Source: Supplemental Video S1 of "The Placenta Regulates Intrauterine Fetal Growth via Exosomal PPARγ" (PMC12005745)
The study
The authors use human placental samples, cultured trophoblasts and preadipocytes, and pregnant mice to ask whether the placenta influences fetal fat development, and whether exosomes (small secreted vesicles) carrying the transcription factor PPARγ play a part.

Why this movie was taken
It belongs to an in vivo tracing experiment. Exosomes isolated from mouse placentas were stained with the green dye PKH67 and injected into the tail vein of pregnant mice on gestational day 14.5; controls received the supernatant from the last labelling wash. About 24 h later, living animals were imaged by two-photon microscopy at the placenta, umbilical cord and fetus. Green is the PKH67 channel; no other marker is stated. The file has no detailed caption, so which of these tissues is in view, and whether the animal received exosomes or control supernatant, is unsure. Single panel; the printed clock runs from 0 to 33.3 s over 1000 time slices (about 0.033 s apart). Scale bar 50 µm.

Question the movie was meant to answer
Is PKH67 signal detectable in the imaged tissue of a living pregnant mouse a day after injection, and if so, where is it and does it move or change over time?

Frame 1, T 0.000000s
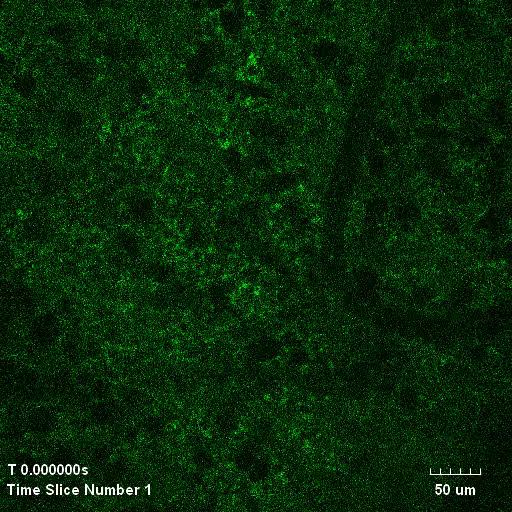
The system is a pregnant mouse in which placental exosomes may act as carriers between placenta and fetus. Exosomes are membrane vesicles roughly 30-150 nm across that cells release, and other cells bind, fuse with or endocytose. In the mouse placenta, maternal blood bathes trophoblast layers that separate it from fetal capillaries, so a vesicle injected into the mother must cross or be handled by these cells to reach the fetus. PKH67 sits in lipid bilayers, so its signal follows dyed membrane, not PPARγ; it can outlast the vesicle, pass to other membranes, or reach cells on lipoprotein and protein contaminants with no vesicle at all [PMC5699187]. From other work, injected exosomes are cleared rapidly from the blood [PMC9229812], so at 24 h I would expect dye mainly inside cells.

Here the tissue gives a weak, grainy signal throughout, with brighter granular patches, one forming a partial ring about 15 µm wide, which could be dye in cells around an unlabelled centre. Rounded dark areas, mostly 5-15 µm across, may be nuclei or small vessel lumens, and a long dark band about 13 µm wide is probably a vessel or connective tissue seam. Single exosomes are too small to resolve. Without a matched control, tissue autofluorescence could explain much of this signal, and one frame cannot show movement.

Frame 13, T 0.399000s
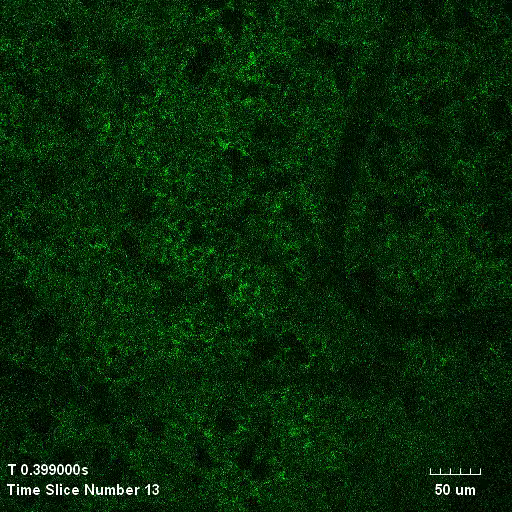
The tissue holds its signal in place over these 0.4 s, which fits dye or natural fluorescence fixed in cells rather than particles carried by blood. The main granular patches and many of the dark areas keep their positions, and no bright object travels between them. The partial ring looks less complete now, but it was still clear a moment earlier; photon noise or a slight focus shift from heartbeat or breathing could explain that, so I would not read it as dye loss.

This stillness does not rule out trafficking inside cells. From other work, motors carry endosomes at about 1 µm/s, so they would move less than 0.5 µm here, close to one pixel.

The dark band also stays put and bends sharply near its lower end, which suits a vessel or a tissue boundary. If it is a vessel, blood could be flowing unseen, because plasma without dye gives no contrast. The signal's source remains open.

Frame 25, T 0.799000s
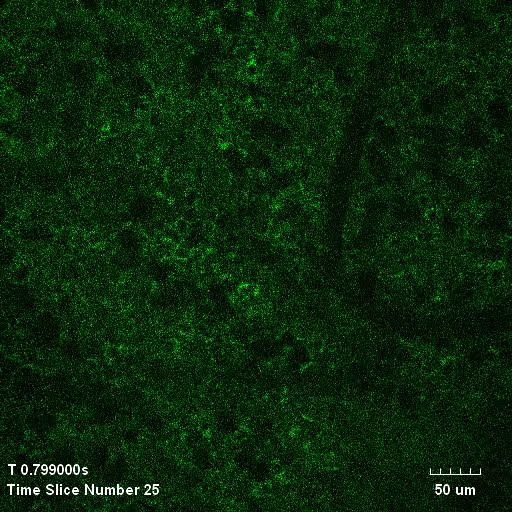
The tissue makes one brief movement in these 0.4 s and then returns, while its cells keep their signal. At about 0.7 s it shifts sideways by a fraction of a micrometre and a broad zone beside the main patches darkens by nearly a fifth, then recovers within roughly 0.1 s. The territory inside the bend of the dark band hardly dims, so different parts of the tissue are displaced differently. Cells cannot take up, break down or move membrane dye and restore it that quickly, whereas a breath can lift and lower tissue on this timescale and change which layer lies in focus.

The central granular patch shows its partial ring again afterwards, so its earlier fading was not dye loss; photon noise in single images is enough to break such a faint outline. The dark band keeps its course and nothing bright travels along it. Unlabelled blood passing through small vessels could add some flicker, but I see no directed movement, and PKH67 remains unseparated from autofluorescence.

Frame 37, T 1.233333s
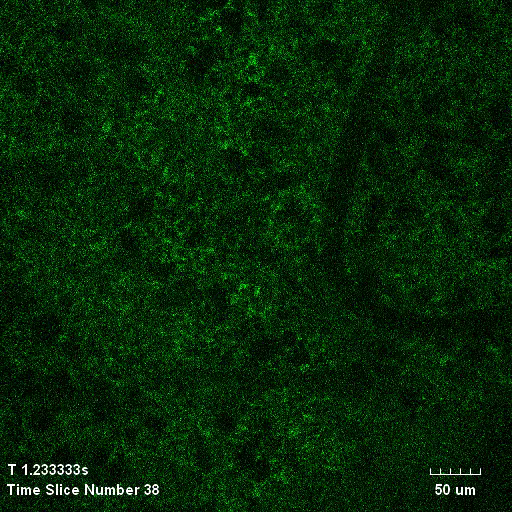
The tissue still keeps its signal in fixed places, and I see no dye being delivered or lost over these 0.43 s. The granular patches stay where they were, and the partial ring is again less complete. No breath-like jump falls in this interval and the tissue stays aligned, so photon noise is the likelier cause than a change of focus or any change in the cells.

The dark band now shows its bend and lower arm more clearly, curving around a territory of granular tissue. A thin strip of signal lines its inner side, with a short, narrower dark pocket beyond it. The strip separates the pocket from the band, so I cannot call it a branch; a neighbouring small lumen or an elongated cell body would also suit. The band itself could be a vessel, or a connective tissue seam around a tissue lobe. Without a vessel marker or visible flow I cannot choose between them. The band's weak signal suggests little dye there, but does not exclude dim vesicles.

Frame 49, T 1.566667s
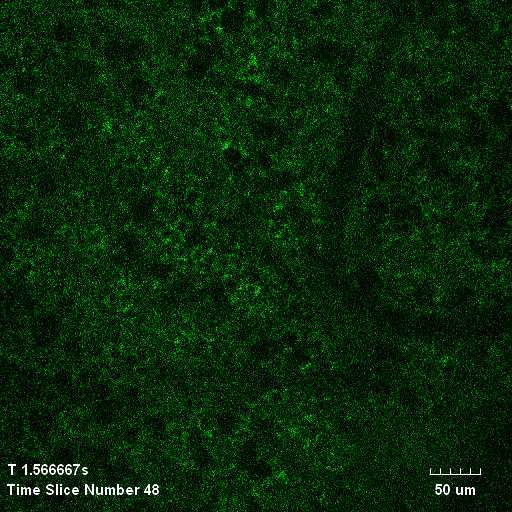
The cells keep their stores in place over these 0.33 s, and I see no real change in them. Beside the upper granular patches, a rounded dark area about 9 µm across carries a compact bright cap on one side, which looks sharper in this image. The cap has held about the same strength since the first second, and a fainter arc on its far side closes it into a small ring. No breath-like jump falls in this interval, so photon noise explains the apparent sharpening better than tissue moving through focus, and nothing suggests dye arriving.

The cap could be a cluster of endosomes or lysosomes beside a nucleus, where dye taken up with membrane might collect, though lipofuscin, a natural fluorescent pigment, also builds up in lysosomes. If the larger dark area is an unlabelled lumen, the cap may lie in a cell of its wall.

The dark band and the thin strip along its inner side stay where they were. No bright particle travels along the band, and the signal could still be PKH67 or autofluorescence.

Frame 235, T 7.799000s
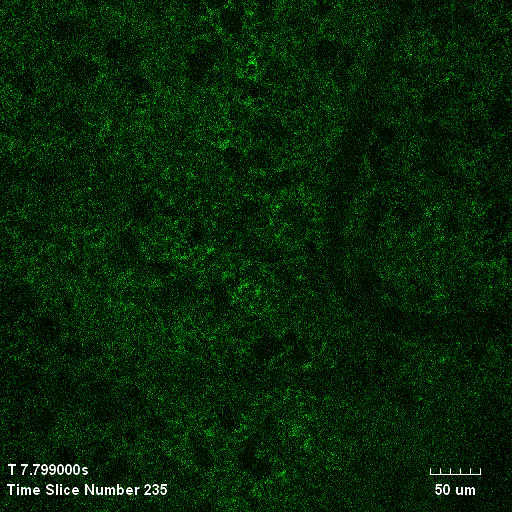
The tissue moves rhythmically over these 6.2 s while its cells keep their stores. At about 2.3, 4.1, 5.9 and 7.5 s it jerks sideways by about half a micrometre and recovers by the next image, a rhythm of roughly 1.7 s that suits slow breathing under anaesthesia. With each jerk, two broad dark strips deepen across the tissue outside the bent band, darkening by about 5-20%. They are probably vessels, seams or overlying folds at another depth, and their return shows that no dye was lost in them.

The granular patches, rounded dark areas and bent band all persist. A motor-driven endosome at about 1 µm/s could now cross roughly 6 µm, yet the patches do not shift by that much relative to their neighbours. This fits a settled store such as lysosomes, though unresolved vesicles could still be exchanging within them.

The compact cap forms the thick side of a ring about 10 µm across, around a dark centre of about 4 µm. It probably belongs to a small cell with perinuclear granules, beside the larger dark area.

The whole field has also dimmed by about 4%. Its smooth, widespread course suggests bleaching or slow focus drift rather than cells clearing dye. PKH67 and autofluorescence remain inseparable.

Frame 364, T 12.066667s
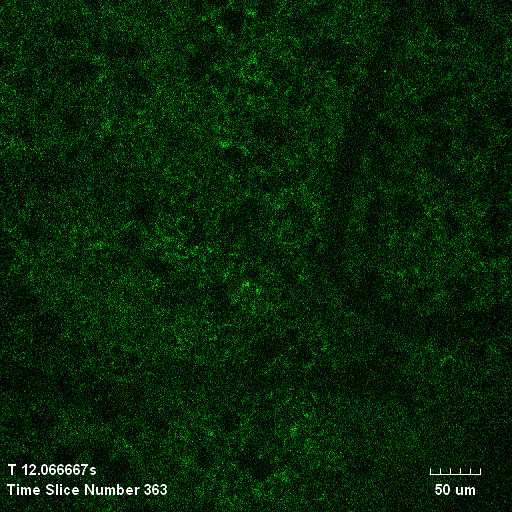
The dark band now looks like a perfused vessel. A single bright speck appears inside it near the bend at about 10.7 s and moves along its straight arm, away from the bend, covering about 84 µm in 1.3 s. Its steady speed, roughly 60 µm/s, and its path along the band's axis argue against chance noise. Molecular motors are tens of times slower, so blood or another fluid probably carries it. This weakens the connective tissue seam reading. In mouse ear skin, venules and capillaries flow below 100 µm/s and arterioles faster [PMC6048163], so this speed in a channel about 13 µm wide could suit a venule, although other organs differ and a lymphatic is not excluded.

The speck could be a cluster of dyed vesicles, a PKH67 aggregate, or a blood cell or platelet carrying dye, but also naturally fluorescent debris. It shows that something fluorescent circulates, not that exosomes do, nor whether the blood is maternal or fetal.

Outside the vessel, the granular patches stay in place and the tissue jerks again at about 9.1 and 10.7 s, so the tissue store appears settled while the vessel contents move.

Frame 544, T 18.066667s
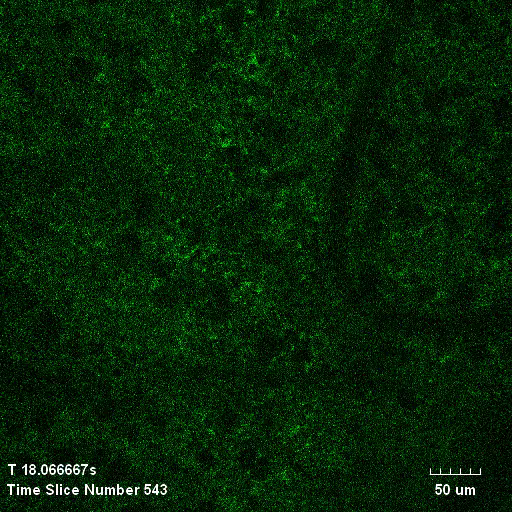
The tissue keeps its signal in the same cells over these 6 s, and the slow dimming of the field has almost levelled off, at about 1%. The granular patches hold their positions relative to each other, which now limits steady motor transport at 1 µm/s across a longer wait and further favours a settled store, or fixed autofluorescence.

The small cell beside the upper dark area again shows granules around a dark centre. Its fainter arc breaks up in single images no more than photon noise predicts, so the ring is probably present throughout and neither breathing nor trafficking is needed to open or close it. The breathing-like jerks continue, clearest at about 14.1 s, and again only deepen the broad dark strips for a moment.

The vessel-like band looks empty of bright objects, with no second speck. Such objects in its fluid therefore seem rare, as expected if most injected vesicles have left the blood by 24 h, though dim single exosomes would be missed. The short dark pocket beside it stays closed off by a strip of signal and shows no flow, so it is more likely a small neighbouring lumen or cell body than a side branch.

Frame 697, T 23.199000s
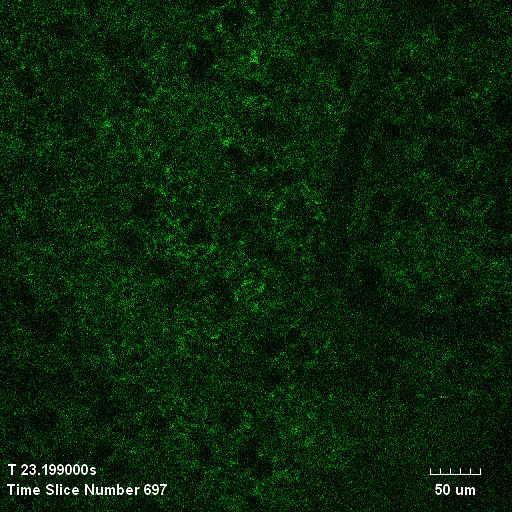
The tissue still holds its signal in the same cells after another 5 s. The field brightens very slightly, by about 2%, and because the change is broad and small a slow drift in depth explains it better than new dye. The granules near the central patch form a partial ring around a darker middle, and those beside the upper dark area look like a one-sided cap. Both outlines are stable across many images, so the differences between single images are photon noise rather than cells rearranging their stores or moving through focus. An endosome moving steadily at 1 µm/s would now have travelled about 5 µm, yet the patches keep their spacing.

The breathing-like jerk is clear at about 19.2 s and weaker at about 22.6 s, and each time the tissue returns to place.

The vessel-like band keeps its course, and its lower arm stays equally dark against the tissue beside it, so nothing suggests that the vessel closes or opens. I see no second speck in it, though a faint or much faster one could pass unseen. PKH67 and autofluorescence remain inseparable.

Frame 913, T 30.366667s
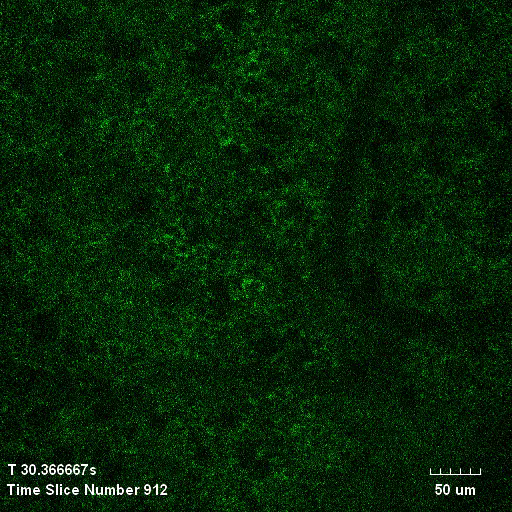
The cells still hold their signal where they held it 7 s ago, and the field changes by less than 2%. The central patch, the band-side cells and the granular cap beside the upper dark area keep their spacing, while the tissue jerks and returns at about 24.3, 26.1, 27.9 and 29.5 s. The broad dark strips deepen with these jerks, but the rings and caps do not open or close in step with them.

The stores have now stayed put for about 30 s. Vesicles about 100 nm wide and free in watery fluid would diffuse roughly 20 µm in that time, about the width of a patch, so these patches are probably not open pools of free exosomes. Bound or internalised dye fits better, but so do autofluorescent granules. Uptake usually takes minutes to hours, so this stillness does not rule out slow delivery.

The dark pocket beside the vessel-like band looks clearer in some images and fainter in others, as noise would make it. It persists in place, separate from the band, and shows no flow. I see no second speck.

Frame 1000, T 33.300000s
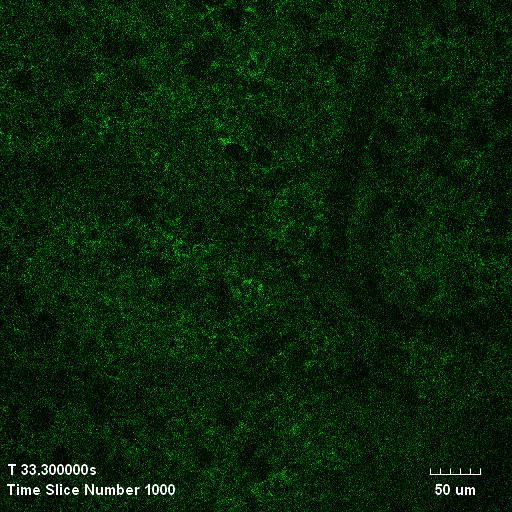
The cells end the movie with their signal stores where they began, but the whole field is about 13% dimmer than at the start. Roughly two-thirds of that fall came in the first 8 s, and it affected patches and background tissue alike, so bleaching, perhaps with slow focus drift, is likelier than cells clearing dye. I see no net delivery or spread. Granules in the central patch again surround a darker middle, with a second, smaller ring beside it, suggesting neighbouring cells with granules packed around unlabelled nuclei. A membrane dye held in endosomes or lysosomes could look like this, as could lipofuscin.

Granules beside the upper dark area look like an open ring in some images and a cap in others. These changes stay within photon noise, and the jerks at about 31.1 and 32.7 s come too rarely to drive them, so the cell probably keeps one lopsided ring throughout.

The vessel-like band and the dark pocket beside it persist, and I see no second speck. The single moving particle thus remains the only sign of transport. The movie supports a weak, settled tissue signal, but without the matched control it cannot show that exosomes delivered it.

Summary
In this experiment, PKH67 follows exosome membrane injected into the mother, which placental cells must bind, take up or pass on before it can reach a fetus. From other work, injected exosomes leave the blood rapidly [PMC9229812], so dye at 24 h should lie mostly inside cells. Here, dozens of cells carry granular signal around dark centres, and these stores keep their places from 0 to 33.3 s while the tissue as a whole drifts by only about 1.5 µm. Every 1.7 s or so the tissue jerks sideways by up to about 0.8 µm, and two broad dark strips outside the bent band deepen for a moment, probably with the animal's breathing. The rings and caps seem to change between single images, but no more than photon noise predicts. From about 10.7 to 12.1 s one bright speck travels roughly 84 µm along the dark band at about 60 µm/s, so the band is probably a perfused vessel. The field dims by about 13%, mostly early and everywhere, which suggests bleaching or focus drift. No net delivery or spread of signal is visible.

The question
The movie answers this partly. The tissue has detectable signal in the PKH67 channel, strongest in granular patches outside the vessel-like band (0, 7.8, 23.2 and 33.3 s). The patches keep their spacing to within about a micrometre and fade only with the rest of the field. One particle moves, at about 10.7-12.1 s. The signal therefore looks mostly settled, with rare transport in fluid. The movie cannot show that the signal is PKH67, because autofluorescence could look the same and no control is in view. Nor can it show that dye is still on exosomes, since PKH67 can reach cells on lipoproteins and proteins too [PMC5699187], that PPARγ was delivered, or which tissue, maternal or fetal, holds it.

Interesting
1. A single bright speck runs along the dark band from about 10.7 to 12.1 s. It could be a dye aggregate, a vesicle cluster, or a blood cell or platelet carrying dye. I am fairly sure fluid carries it, but unsure what it is. Its speed, about 60 µm/s in a channel about 13 µm wide, could suit a venule, as in mouse ear skin [PMC6048163]. A far-red plasma dye with platelet, leukocyte and lymphatic markers, plus dye-only and wash-supernatant controls, would test this.

2. Many cells show granules around a dark centre, but a few are much brighter than the rest, including two small neighbouring rings in the central patch. Certain cells, such as macrophages or particular trophoblasts, may take up more membrane, or simply hold more lipofuscin. I am fairly sure of the pattern, not its cause. Spectral imaging, uninjected tissue, and LAMP1, F4/80 and cytokeratin staining would separate these.

3. The jerks repeat at about 35 per minute, which suggests slow breathing under anaesthesia, though uterine or vascular motion could contribute. They darken some tissue strongly and leave the territory inside the bend almost unchanged, so the tissue does not move as one rigid block. I am fairly sure of the rhythm. Recording respiration and ECG during fast z-stacks would test its source, and show whether the broad dark strips are deeper vessels.

